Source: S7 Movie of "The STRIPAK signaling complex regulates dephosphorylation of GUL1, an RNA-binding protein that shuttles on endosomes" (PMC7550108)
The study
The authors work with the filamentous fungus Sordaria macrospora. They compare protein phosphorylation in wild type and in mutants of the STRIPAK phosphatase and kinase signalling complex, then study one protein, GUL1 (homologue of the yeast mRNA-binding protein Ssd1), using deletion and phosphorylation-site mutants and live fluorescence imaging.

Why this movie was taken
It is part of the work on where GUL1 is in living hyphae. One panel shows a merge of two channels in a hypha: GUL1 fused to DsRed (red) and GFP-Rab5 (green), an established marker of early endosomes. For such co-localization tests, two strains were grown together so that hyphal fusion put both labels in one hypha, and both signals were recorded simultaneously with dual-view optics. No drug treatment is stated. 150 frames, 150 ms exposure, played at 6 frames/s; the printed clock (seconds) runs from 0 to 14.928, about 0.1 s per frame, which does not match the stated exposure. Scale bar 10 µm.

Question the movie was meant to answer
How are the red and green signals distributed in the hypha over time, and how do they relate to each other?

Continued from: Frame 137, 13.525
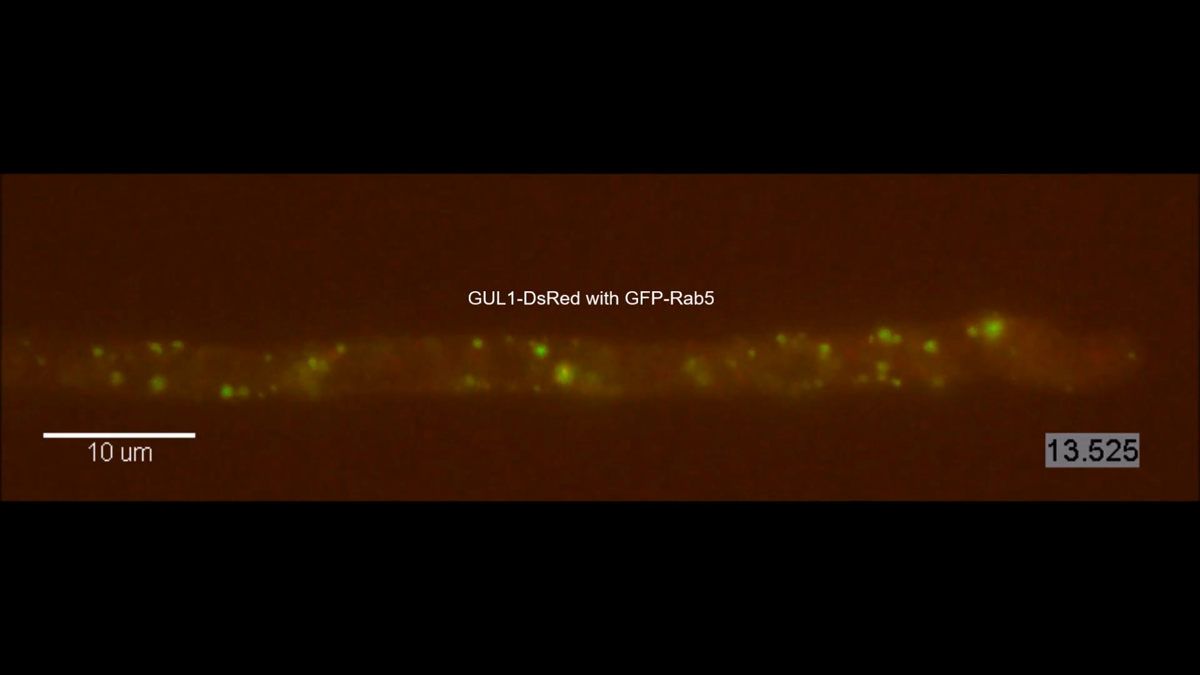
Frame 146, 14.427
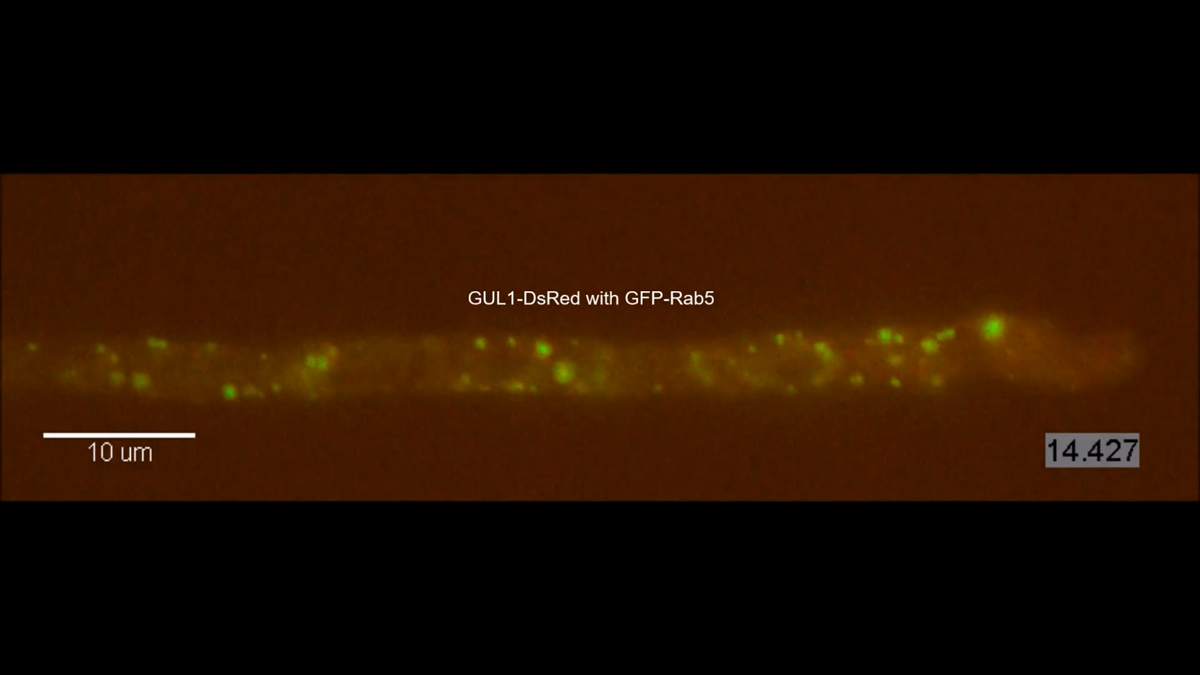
The compact early endosome that left the bulge cluster keeps travelling, so its departure was the start of a directed run. This Rab5 endosome moves a further 1.5 µm or so away from the tip in 0.9 s, near 1.7 µm/s and without an evident reversal, while the larger group stays parked. The steady direction strengthens the case for dynein. By the end it nears a stationary edge endosome and looks drawn out, which could be blur or an unresolved neighbour.

Ahead of mid-hypha, a faint Rab5 endosome along the lower edge begins to run away from the tip, covering about 1.5 µm. Toward the rear, the larger endosome already under way moves about 1 µm more rearward, much of it in a 0.2 s burst, while its neighbour holds. On the opposite edge, one endosome probably runs about 2 µm tipward, but crowding makes this track uncertain.

The compact runner looks relatively GUL1-rich early, yet mainly Rab5-rich later, as the balance also shifts in the medium. No distinct GUL1 focus stays with it, so it is a weaker case for co-transport than the earlier joint run behind mid-hypha. The endmost apical speck dims without extending its earlier shift, and the GUL1 haze persists.

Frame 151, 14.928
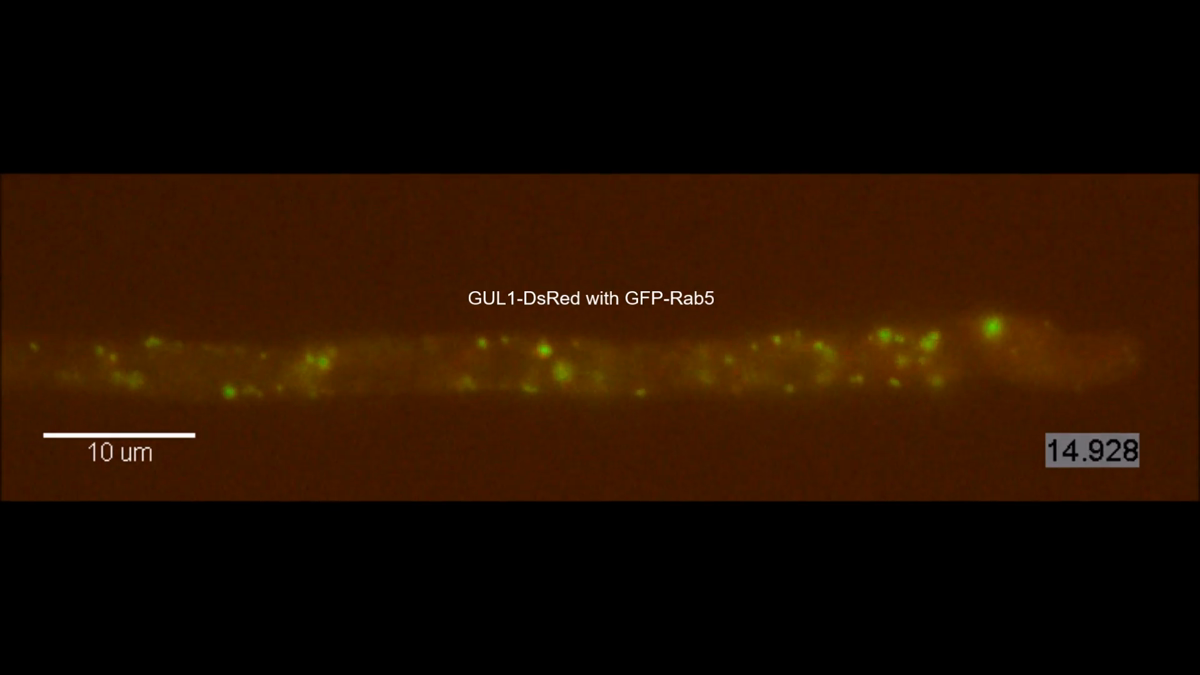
The compact early endosome keeps running to its neighbour. It moves about 1 µm further from the tip in 0.5 s, near 2 µm/s with little change of pace, and meets the parked edge endosome. It stays drawn out throughout and leaves nothing behind, so an elongated organelle or a moving pair fits better than a stationary neighbour. Contact or fusion cannot be judged at this spacing.

Ahead of mid-hypha, the other Rab5 endosome runs steadily rearward along the lower edge, a little over 1 µm in 0.5 s, at dynein-like speed, with at most weak GUL1 signal. The rear's larger endosome slows to about 1 µm/s as it nears its neighbour. The large bulge endosome stays parked. An upper-edge apical speck sharpens in place, probably through focus.

GUL1 ends mostly diffuse, and its apical haze is now about a third weaker above the medium than at the start, through bleaching, focus or net loss. The brightest mid-hypha endosome still carries GUL1. Across the movie, endosomes and discrete GUL1 particles both moved at motor speed; a few GUL1 foci moved together with Rab5, but several ran without a visible Rab5 partner.

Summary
Early endosomes and GUL1 particles both form mixed populations in this hypha: many stay parked while individuals run, probably driven by dynein away from the tip and kinesin-3 toward it. From 0 to 3.8 s, a Rab5 endosome leaves the apical region, reaching about 2.7 µm/s. At about 1.1 s a tipward GUL1 focus reaches a parked endosome and the two start forward together. From 3.5 to 5.5 s another GUL1 focus runs about 4 µm tipward without a visible Rab5 partner, and from 4.0 to 6.9 s a Rab5 endosome runs nearly 8 µm tipward, passing a parked one. Between 4.9 and 7.8 s a GUL1 focus runs about 9 µm rearward, then apparently turns back. From 9.7 to 11.8 s a small endosome and GUL1 run rearward together behind mid-hypha. Between 13.0 and 14.9 s the compact endosome leaves the bulge cluster and runs without a clear pause. Still neighbours argue against bulk flow. Speeds follow the printed clock; a 150 ms frame interval would lower them by about a third. No motor or microtubule was imaged.

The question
The movie answers much of it. Rab5 marks many discrete endosomes, parked or moving both ways. GUL1 is mostly haze, but it also forms discrete foci that run both ways at roughly 1.3-3.5 µm/s; the unmerged movie of the same hypha (S6) shows the same runs. The relationship is partial. The brightest mid-hypha endosome carries GUL1 throughout. One GUL1 focus and one endosome move off together (01.1-02.0), with weaker GUL1 following later. The longest joint run covers about 4 µm (10.320-11.422), GUL1 leading by about half a micrometre and then closing in. Yet several GUL1 foci run (03.807-05.5) or sit parked (04.508) without visible Rab5, and many Rab5 runs, including the apical one and the compact one leaving the bulge, show no distinct GUL1 focus. Co-movement is therefore supported for a minority, without proof of attachment. Small overlapping spots in the merge are weak evidence by themselves.

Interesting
1. GUL1 foci move at endosome speed, in both directions, often where no Rab5 endosome is visible. They may ride endosomes with too little Rab5 to detect, other carriers, or motors more directly. I am sure of the runs, less of the absent partner. Tracking GUL1 with a membrane dye and in kinesin-3 or dynein mutants would separate these.

2. The apical 9 µm holds few Rab5 endosomes yet keeps a GUL1 haze, which fades by about a third in 15 s and faster than GUL1 farther back. Most apical GUL1 may be independent of endosomes, but bleaching or focus could cause the fading. Photobleaching the apex, with and without microtubules, would test how GUL1 is replenished.

3. The bulge retains a large endosome for 15 s but releases a compact one. It could be a capture site, a future branch or a crowded pocket. Retention is clear, function a guess. The apex also does not visibly extend, so this may not represent a fast-growing tip. Longer imaging with microtubule and polarity markers would distinguish these.

